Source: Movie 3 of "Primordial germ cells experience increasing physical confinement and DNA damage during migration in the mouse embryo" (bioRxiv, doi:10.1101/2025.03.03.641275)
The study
The authors examine how primordial germ cells (PGCs, the precursors of sperm and eggs) migrate in mouse embryos from E7.5 to E9.5, using live imaging and fixed samples, and how the surrounding tissue and extracellular matrix relate to that migration.

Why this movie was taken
It is part of the description of extracellular matrix around PGCs. A live, cultured E7.5 embryo is filmed at its proximal-posterior portion, with no drug treatment mentioned. It carries Lamb1-tdTomato (a laminin chain fused to a red fluorescent protein, reporting laminin) and Sox2-eGFP (used as the PGC marker). Left panel: merge, with Lamb1-tdTomato in green and Sox2-eGFP in magenta; middle: Lamb1-tdTomato alone; right: Sox2-eGFP alone. The printed clock runs from 00:00 to 06:00 (hh:mm) over 73 frames, about 5 min apart. The scale bar's length is not stated for the movie. A white arrowhead in the first frame is not explained.

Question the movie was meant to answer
Where are laminin and the PGCs relative to each other in this region, and does this change over time?

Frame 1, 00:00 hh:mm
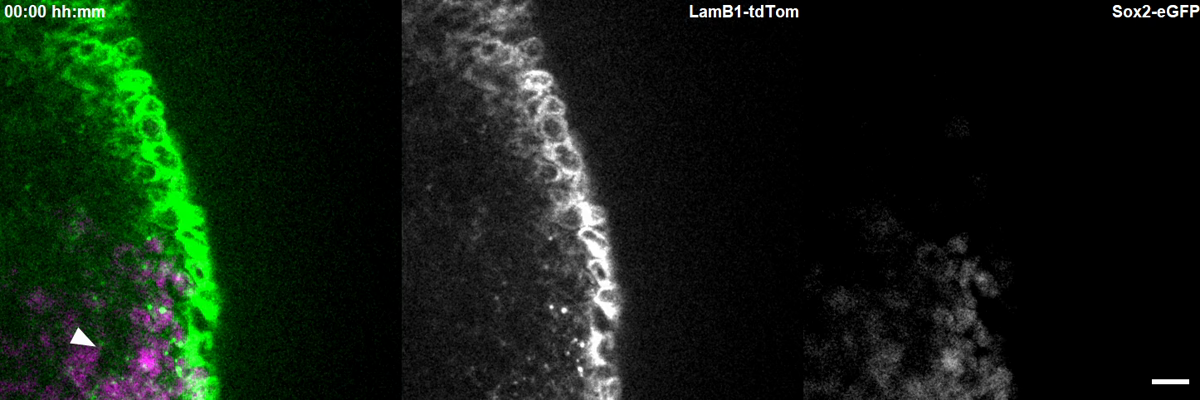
Primordial germ cells arise at the proximal-posterior end of the mouse embryo, and around E7.5 they are known to move from the posterior primitive streak region toward the endoderm that will form the hindgut. Laminin is a main component of basement membrane, the sheet under epithelia such as the endoderm, and it can act as either a barrier or a foothold for migrating cells. The movie asks where that matrix lies relative to the PGCs, and whether the arrangement changes over six hours.

At the start, laminin is concentrated in the embryo's outer epithelium, probably visceral endoderm. Its cells show strong Lamb1-tdTomato around dark centres, likely nuclei or vacuoles. This pattern suggests that much of the reporter is inside the cells, in the secretory pathway, so brightness here is not simply deposited matrix.

The Sox2-eGFP cells form a loose population inside this layer, and the outermost ones lie against it. Sox2 also marks epiblast, so some of the deeper cells may not be PGCs. Among them Lamb1 is weak and diffuse, with scattered bright puncta near the endoderm that could be matrix fragments or vesicles. No continuous laminin sheet is resolved between the two populations, though glare from the endoderm could hide a thin one. A single frame cannot show migration.

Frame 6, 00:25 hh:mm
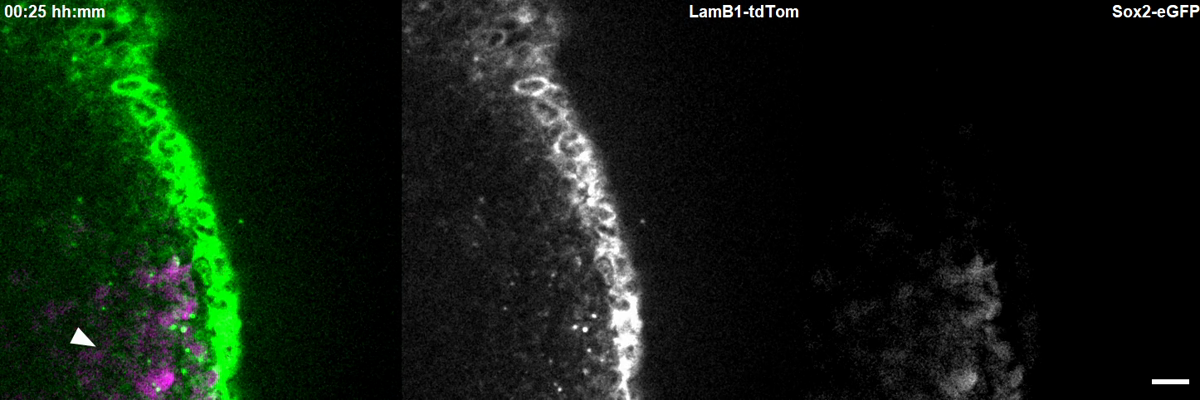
The embryo's tissues move together over these 25 minutes, with no clear sign that PGCs are migrating relative to the endoderm. The laminin-rich endoderm shifts outward, and the neighbouring Sox2-eGFP cells shift with it by a similar amount, so growth, a change of embryo shape or drift in culture explains most of the displacement. The outermost Sox2-positive cells remain just inside the endoderm, and none is seen crossing it. Sox2-eGFP dips and recovers around 00:10, most likely from a shift in focal plane, so the dimmer deep cells need not have lost expression or left.

Two bright Lamb1 puncta among the Sox2-positive cells stay paired throughout and travel with the surrounding tissue. That persistence argues against short-lived secretory vesicles and fits extracellular laminin deposits, although long-lived intracellular compartments remain possible. The basic arrangement is unchanged: strong Lamb1 in the endoderm and sparse, punctate Lamb1 around the Sox2-positive cells.

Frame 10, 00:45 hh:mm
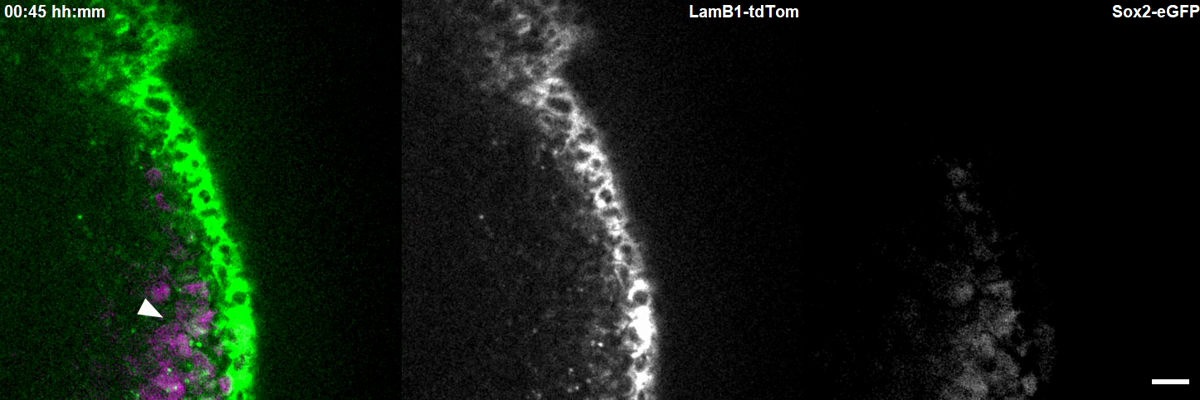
The embryo is still moving as a whole, and the optical section now passes through a slightly different part of it, so the apparent spread of Sox2-eGFP cells is not yet evidence of migration. Faint Sox2-positive cells appear proximally along the inner side of the endoderm from about 00:30 and are clearer by 00:45, while deeper ones fade. The newcomers emerge in place and no cell can be followed from the main cluster, so they more likely entered the focal plane than crawled there. The endoderm also shows a sharper proximal bend, which could be folding or the same change of section.

The Lamb1 pair among the Sox2-positive cells lasts the whole 45 minutes, drifting outward and distally with the tissue, which still fits deposited matrix or a long-lived compartment. It is not rigid, however: two more puncta lie beside it at 00:30–00:35 and are mostly gone by 00:45, the spacing of the pair changes, and its smaller member dims. Mobile vesicles, or spots tilting through the focal plane, could explain that. No Sox2-positive cell is seen crossing the endoderm, and faint eGFP-channel signal within it may be bleed-through or autofluorescence.

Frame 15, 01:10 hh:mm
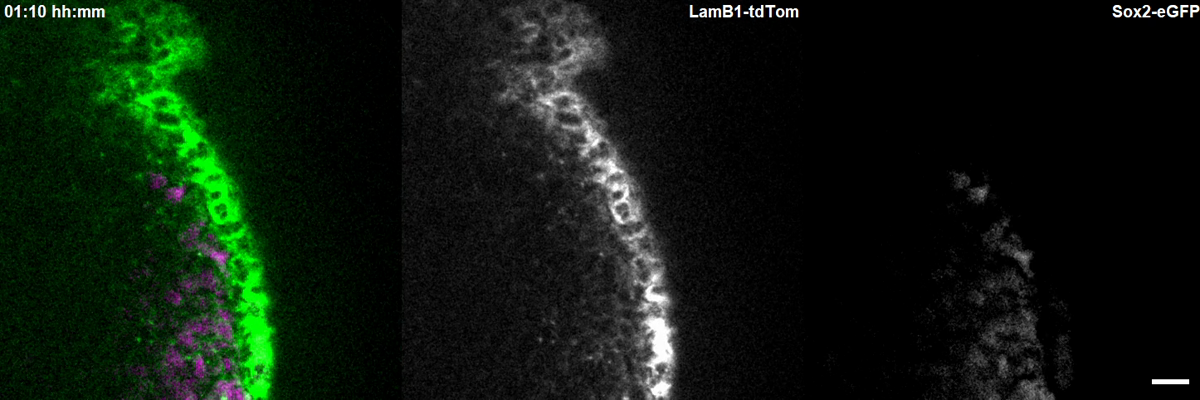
The Sox2-eGFP cells now form a looser band that tapers proximally beneath the endoderm, but directed PGC migration still cannot be separated from a changing section. Two proximal cells stand out by 01:10. Cells at about that site were visible at 00:45 and dimmed around 00:50–00:55, so the later brightening probably reflects their return to focus rather than new arrivals or induced Sox2, although their identity through the dim phase is uncertain.

Farther distally, an elongated Sox2-positive profile reaches the inner face of the endoderm at 01:10. It could be a PGC extending along or toward that epithelium, but one frame cannot exclude two overlapping cells. The endoderm keeps moving outward and stays continuous, and no cell is seen entering it.

The brightest Lamb1 puncta among the Sox2-positive cells fade early, leaving weak, patchy signal. Since the section is changing too, this does not demonstrate laminin breakdown.

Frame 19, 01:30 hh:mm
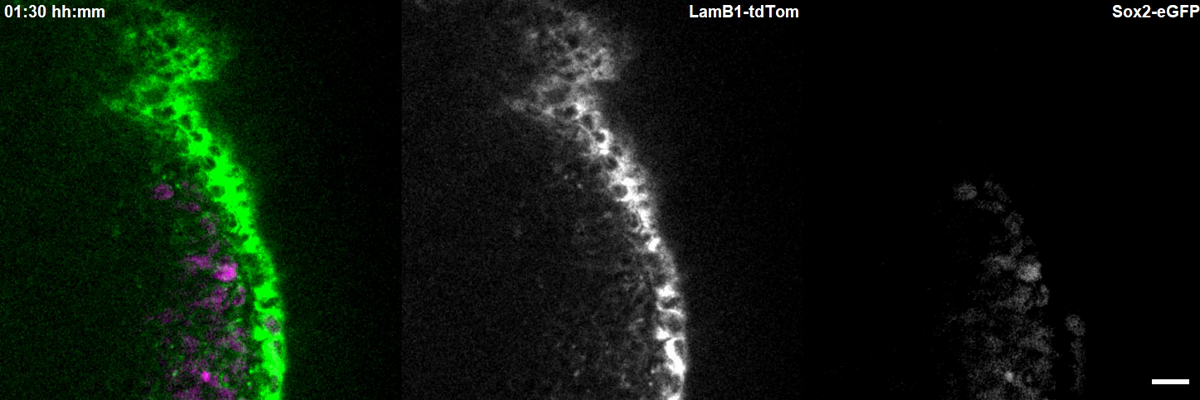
The outermost Sox2-positive cells stay beneath the endoderm and appear to change shape there rather than pushing through it. The elongated profile I noted at 01:10 breaks up into separate bodies by 01:20. Its brightest part becomes a compact, round cell by 01:30, just inside the endoderm. This could be a PGC retracting an extension or rounding up, perhaps before division, but overlapping cells separating as the section shifts would look similar, so the 01:10 shape is now weaker evidence for reaching toward the endoderm.

More distally, a round eGFP-positive body becomes clearer within the endoderm, in a Lamb1-poor centre. That position makes tdTomato bleed-through, which I suggested earlier, less likely here. It could be a PGC already among the endoderm cells, an endoderm cell with weak eGFP, or autofluorescence; no cell is seen crossing to reach it.

Around the inner Sox2-positive cells, Lamb1 remains faint and patchy, with no resolved continuous sheet.

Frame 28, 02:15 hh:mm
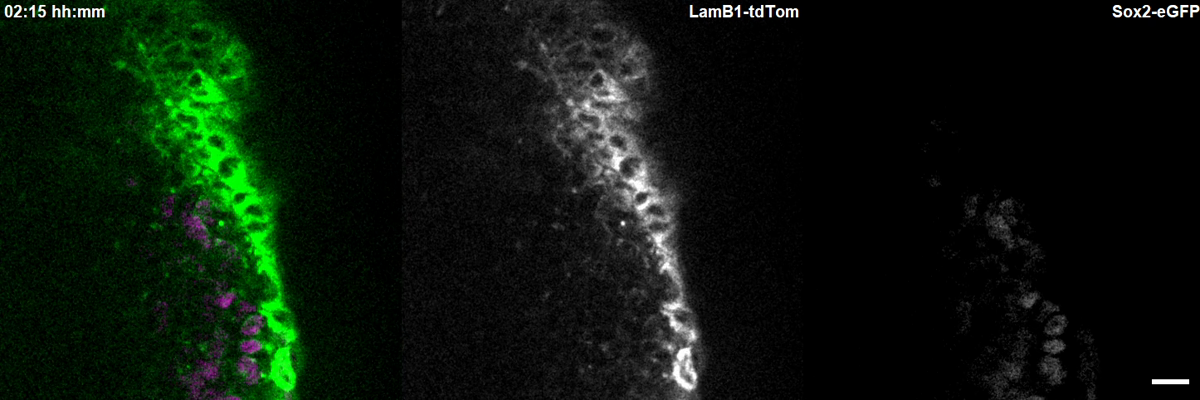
The Sox2-eGFP cells gather into clearer groups beside the endoderm, and the distal ones now form a short file of compact cells against its inner face. This ordering builds gradually from about 01:50, so it could reflect PGCs settling along the epithelium, although the changing section could also reveal cells already there.

More proximally, a round Sox2-positive cell and its neighbour stay distinct until about 02:00, then become a slanted cluster closer to the endoderm by 02:10. Active shape change and movement are possible, but individual identities are lost across that step.

A bright Lamb1 punctum between this cluster and the endoderm persists from about 01:45, moving distally with the epithelium. It behaves more like a tissue-anchored matrix deposit than the earlier puncta did, though a long-lived vesicle remains possible.

The proximal endoderm broadens and its sharp bend smooths, which argues against progressive folding there. No PGC is seen crossing the endoderm, and no continuous laminin sheet is resolved along its inner face.

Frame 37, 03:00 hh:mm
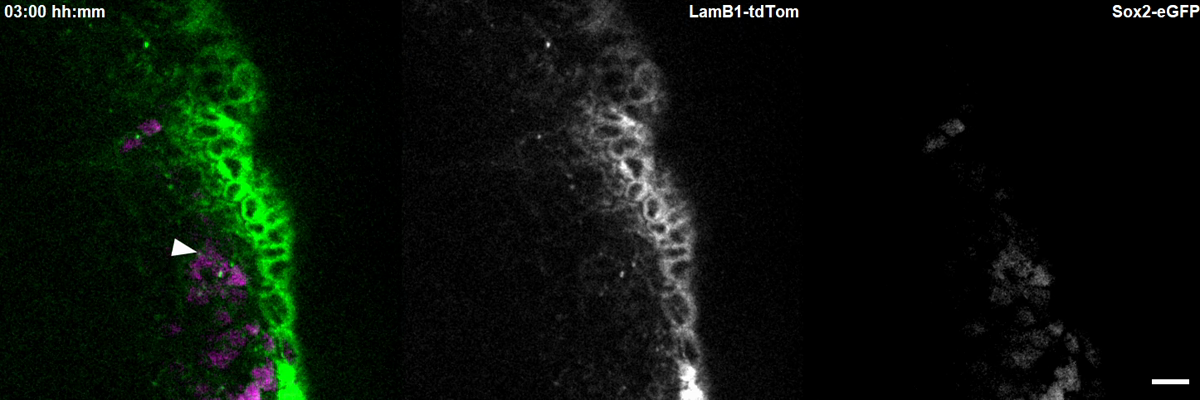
Sox2-positive cells rearrange around a persistent Lamb1 punctum, which suggests contact between PGCs and small laminin deposits rather than a continuous sheet. The authors' arrowhead marks this spot at 02:20 and then stays fixed while the spot drifts distally and slightly outward, away from it. The punctum lies just distal to a bright cell at 02:30, between two cells at 02:45, and within a looser cluster at 03:00, where a second punctum is also visible. Its slow, steady drift beside changing cells fits extracellular matrix, but a vesicle inside a PGC would also stay with the cluster. Whether the cells grip it cannot be told.

This is probably not the punctum that moved with the endoderm up to 02:15: between 02:15 and 02:20 the position jumps inward by about one cell diameter, far more than in any later step, while the epithelium hardly moves.

Proximally, two Sox2-positive cells brighten from faint traces at about 02:30, with a Lamb1 spot between them by 03:00. They emerge almost in place, so entry into focus remains likelier than migration. The distal file breaks up, making stable settling there less convincing, and no cell is seen crossing the endoderm.

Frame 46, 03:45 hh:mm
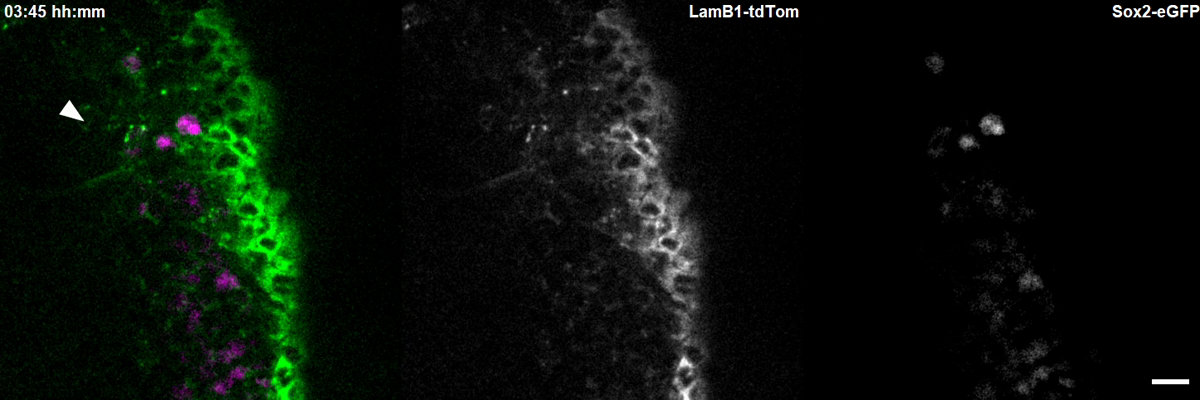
Proximal Sox2-positive cells, probably PGCs, now lie nearer the endoderm, giving the best hint so far of movement relative to it. One compact cell brightens by 03:10 and moves gradually toward the endoderm through 03:30, while the epithelium beside it shifts less. A second cell appears by 03:30 and is two-lobed and close to the endoderm by 03:40. Active migration is plausible, but entry into focus may contribute, and the two lobes could be a division or touching cells.

Lamb1 puncta accumulate deeper in the tissue, at the authors' relocated arrowhead, and by 03:45 they partly outline a faint Sox2-positive cell. That fits patchy pericellular laminin, though vesicles near its edge remain possible.

A faint Lamb1 strand also extends inward, and a thin line appears along part of the distal endoderm's inner face by 03:40. The line may be basement membrane, so my "no continuous sheet" may partly reflect the earlier section. The distal cluster becomes dim and scattered, probably leaving focus, and no cell is seen crossing the endoderm.

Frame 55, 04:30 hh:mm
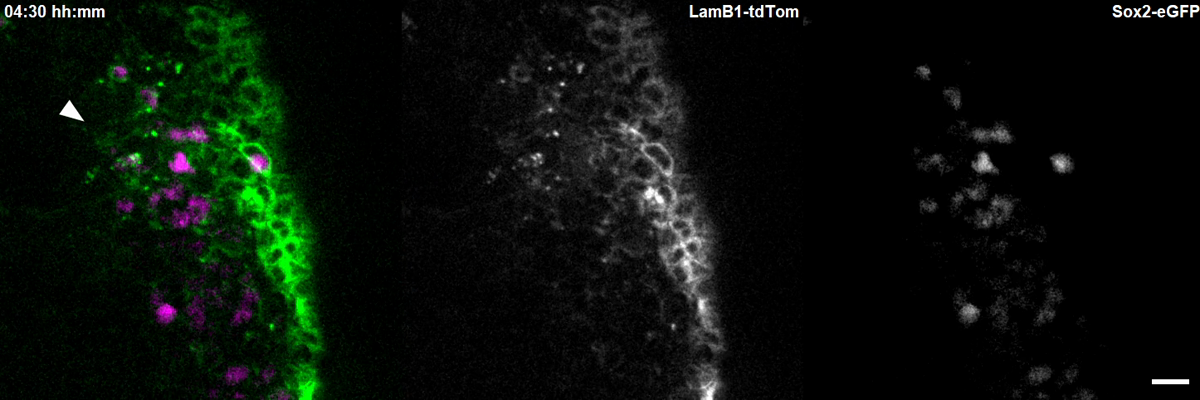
Probable PGCs now reach the endoderm, and one lies within it. The two-lobed cell elongates, closes the narrow gap that separated it from the epithelium at 03:40, and by 04:00 its outer end touches the Lamb1-rich inner edge. At 04:05 there are two separate bodies, the outer one against that edge, and both dim by 04:20. This fits a cell reaching out and dividing, or two cells parting, without visible entry.

More distally, a bright Sox2-positive cell overlaps the end of a Lamb1-outlined endoderm cell at 04:30. Its strong eGFP makes autofluorescence unlikely, so this is the clearest sign yet of a PGC in that layer. But nothing was there at 04:25, so it came into focus, or moved from another plane, within one five-minute step; no crossing is witnessed.

The brightest deeper cell is rounded at 04:15, has a short tail by 04:20 and is angular at 04:30, which suggests active protrusion without net travel toward the endoderm.

Lamb1 puncta multiply deeper in the tissue from about 04:00 and partly overlap a faint Sox2-positive cell, fitting surface laminin or vesicles inside it. The thin line along the distal endoderm does not persist, weakening my basement-membrane reading.

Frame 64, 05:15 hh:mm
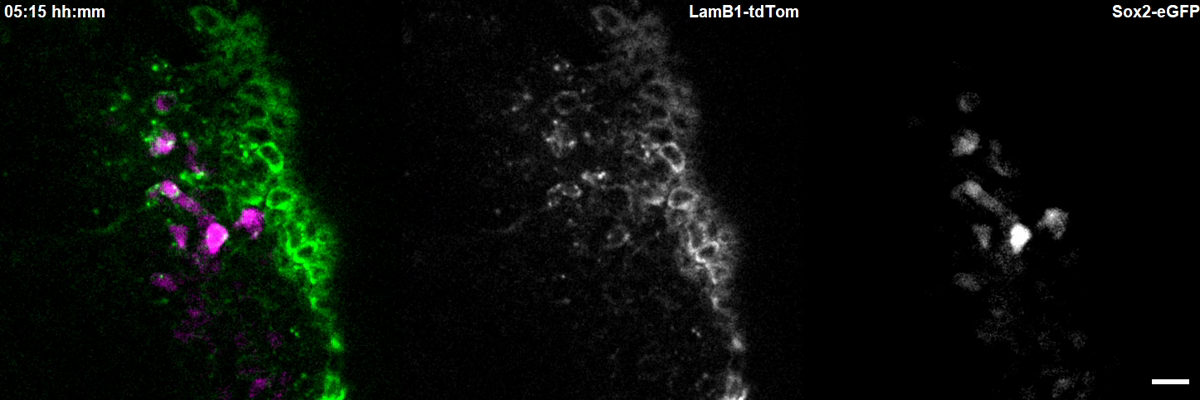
A probable PGC moves out of the endoderm layer and back to its inner side, the clearest tracked migration so far. The bright cell that overlapped the endoderm at 04:30 can be followed as it slides distally past a Lamb1-outlined endoderm cell that stays nearly in place. It extends a small inward bulge at 05:00, then lies just inside the epithelium by 05:10. Tissue drift alone cannot explain this, although the endoderm's outward shift widens the gap and changing focus probably explains much of the cell's brightening and dimming. My 04:30 note therefore caught a transient position, or overlap at the layer's edge, not lasting entry.

A second Sox2-positive cell brightens nearby by 05:00. A band joins it to a Lamb1-decorated cell by 05:10, which could be a long process or cells in file.

Deeper Sox2-positive cells increasingly carry Lamb1 puncta along their edges, and one has a partial Lamb1 ring. This strengthens the case for patchy pericellular laminin, but cannot distinguish matrix from intracellular Lamb1 or show who made it.

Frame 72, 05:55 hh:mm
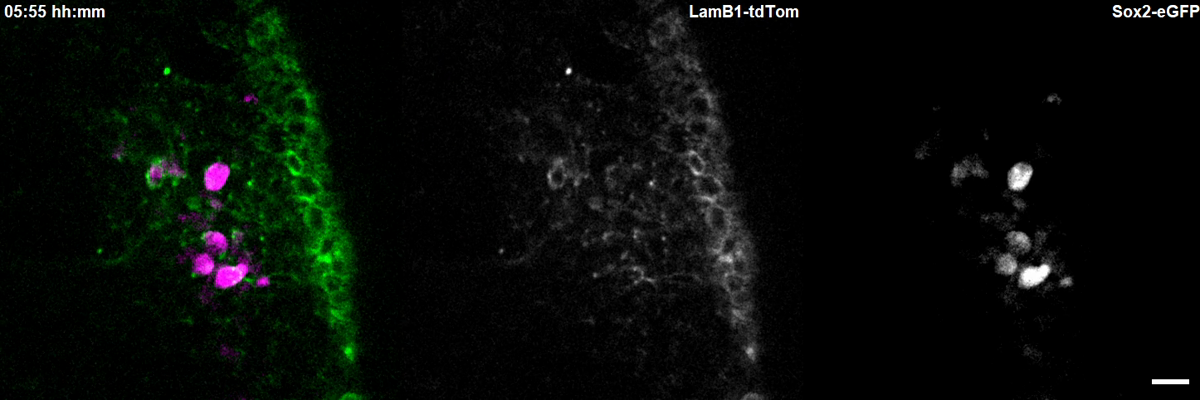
A probable PGC travels distally alongside the endoderm and then turns toward it, moving over one cell length while nearby endoderm cells shift much less distally. The brightest Sox2-positive cell lies lengthwise along the tissue at 05:20. At 05:35 a short process at its distal, leading end meets another Sox2-positive cell, which may be true contact or overlap. By 05:45 that neighbour has faded and the process is gone, and by 05:50 a blunt protrusion points toward the endoderm instead. From 05:40 a thin Lamb1 strand runs between this cell and that epithelium, and a small eGFP fragment lies near the strand at 05:55. The cell could be extending along laminin, but the strand might be another cell's edge. The gap is not closed, partly because the endoderm moves outward.

The cell that left the endoderm fades by 05:20, so its fate is unknown. The joining band separates into discrete bodies by 05:30, favouring cells in file over one long process.

More proximally, a cell brightens almost in place and rounds up without visible Lamb1 around it, while a deeper, faint cell keeps a partial ring, so pericellular laminin is not uniform. Beyond them a nearly label-free space widens beside the proximal endoderm, edged by a thin Lamb1 line; it is probably fluid-filled exocoelom, whether enlarging or newly in section.

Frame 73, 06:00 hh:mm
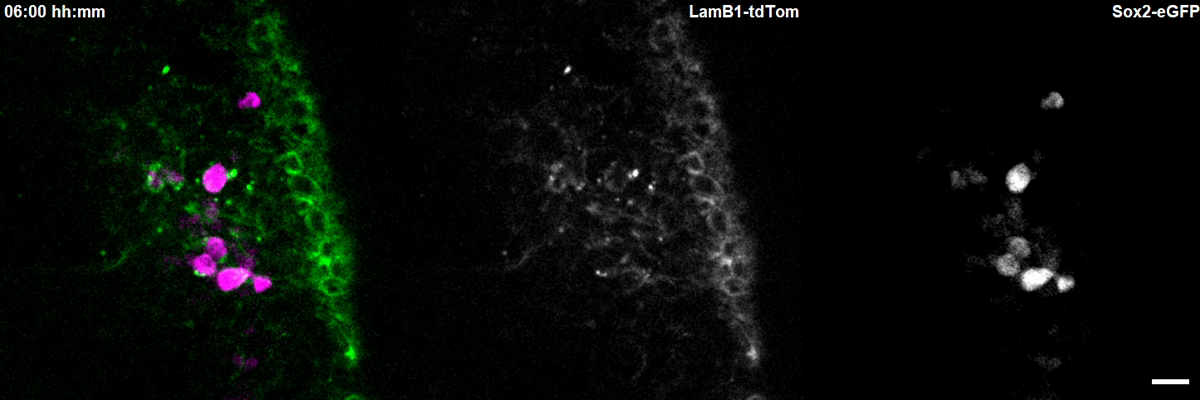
The Sox2-positive cells, probably PGCs, end the movie inside the endoderm with small Lamb1 deposits at some of their edges and a gap still separating them from that epithelium. A new one becomes clear far proximally, beside the label-free space and closer to the endoderm than the main group; only a trace was there at 05:55, so it probably came into focus. The eGFP fragment I noted at 05:55 becomes a larger, brighter body almost touching the tapered end of the brightest cell. It is more likely a second cell coming into focus than debris, though a swelling protrusion of its neighbour remains possible. The strand toward the endoderm is now hard to make out, weakening the idea of a laminin track.

Bright Lamb1 puncta appear beside the rounded proximal cell, so its bare edge at 05:55 partly reflected the section. The deeper partial ring looks more broken. Such changes within five minutes suggest focus shifts or mobile vesicles as much as matrix remodelling.

Over six hours, Lamb1 contacts do not build steadily. Bright puncta lie among the first, more distal cells, become scarce there by about 01:30, and are roughly twice as numerous in the inner tissue after 04:30 as around 03:00–03:45. They remain patchy, without a stable continuous sheet. The movie shows this association, not whether laminin guides migration.

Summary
Laminin is produced by, and deposited beneath, epithelia such as the endoderm, and PGCs are known to travel from the base of the allantois into this layer, which forms the hindgut (PMC6403387). At 00:00, outer cells, probably visceral endoderm, carry strong Lamb1 around dark centres, likely much of it still intracellular. A loose Sox2-positive population lies inside them, with some bright Lamb1 puncta among its outer cells. Until about 02:15, whole-tissue movement and changing focus explain most apparent rearrangement. From 02:20 to 03:00 a Lamb1 punctum stays among shifting Sox2-positive cells. From about 04:00 bright puncta become more numerous deeper in the tissue, many along the edges of Sox2-positive cells. One elongated cell reaches the inner edge of the endoderm by 04:00. The best-tracked cell overlaps the endoderm at 04:30 and lies just inside it by 05:10, nearly two cell diameters farther distally; another moves distally from 05:15 to 05:50. Both moved relative to nearby endoderm, so at least some probable PGCs are motile. At 06:00 the bright Sox2-positive cells are mostly compact and lie inside the endoderm, among patchy Lamb1 spots and strands.

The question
The movie answers this partly. Laminin is strongest in the endoderm, and most Sox2-positive cells lie on its inner side (00:00, 01:10). Their local association with Lamb1 changes without a steady climb: bright puncta among the first distal cells (00:00), few by about 01:30, then frequent spots, partial outlines and nearby strands among the more proximal cells (04:30, 06:00). Bright spots in the inner tissue roughly double between 03:00–03:45 and 04:30–05:25, even though overall Lamb1 signal is falling. So laminin becomes more evident around PGCs in the same period as their clearest movements, but the section also shifts to more proximal tissue. Contacts are uneven, and no stable continuous sheet is resolved between PGCs and endoderm. The movie cannot separate extracellular laminin from intracellular Lamb1, show who made it, or show that it guides migration. Sox2 alone also leaves the identity of early, deeper cells uncertain.

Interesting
1. Sox2-eGFP goes from many dim cells (00:00) to fewer, much brighter ones (06:00). PGCs are known to switch Sox2 back on between E6.75 and E7.5 (PMC6403387), so they may be raising it while neighbouring epiblast-derived cells lose it. Confidence is low to moderate, since focus and tissue depth also change. Volumetric tracking with a second PGC marker, such as Stella or Blimp1, would test it.

2. Discrete Lamb1 puncta and strands increase in the inner tissue late on (04:30, 06:00), while mean Lamb1 falls by about two-thirds in both the endoderm and the inner tissue. That shared loss looks like bleaching or depth, not reduced endoderm production; the local spots rise against it. Inner cells may be assembling matrix, with low to moderate confidence. PGC precursors around E6 mostly lack contact with laminin, and laminin blocks their specification (PMC11373592), so later contact would mean that PGCs meet laminin only after their fate is set. Lamb1 transcript imaging, and surface laminin staining without permeabilisation at successive stages, would help.

3. One Sox2-positive cell overlaps the endoderm at 04:30 and is inside it by 05:10. PGCs may probe or briefly enter this layer before leaving. I am moderately sure of relative movement, less sure of entry. Faster three-dimensional imaging with membrane labels would distinguish insertion from overlap, and blocking laminin-binding integrins would test adhesion.

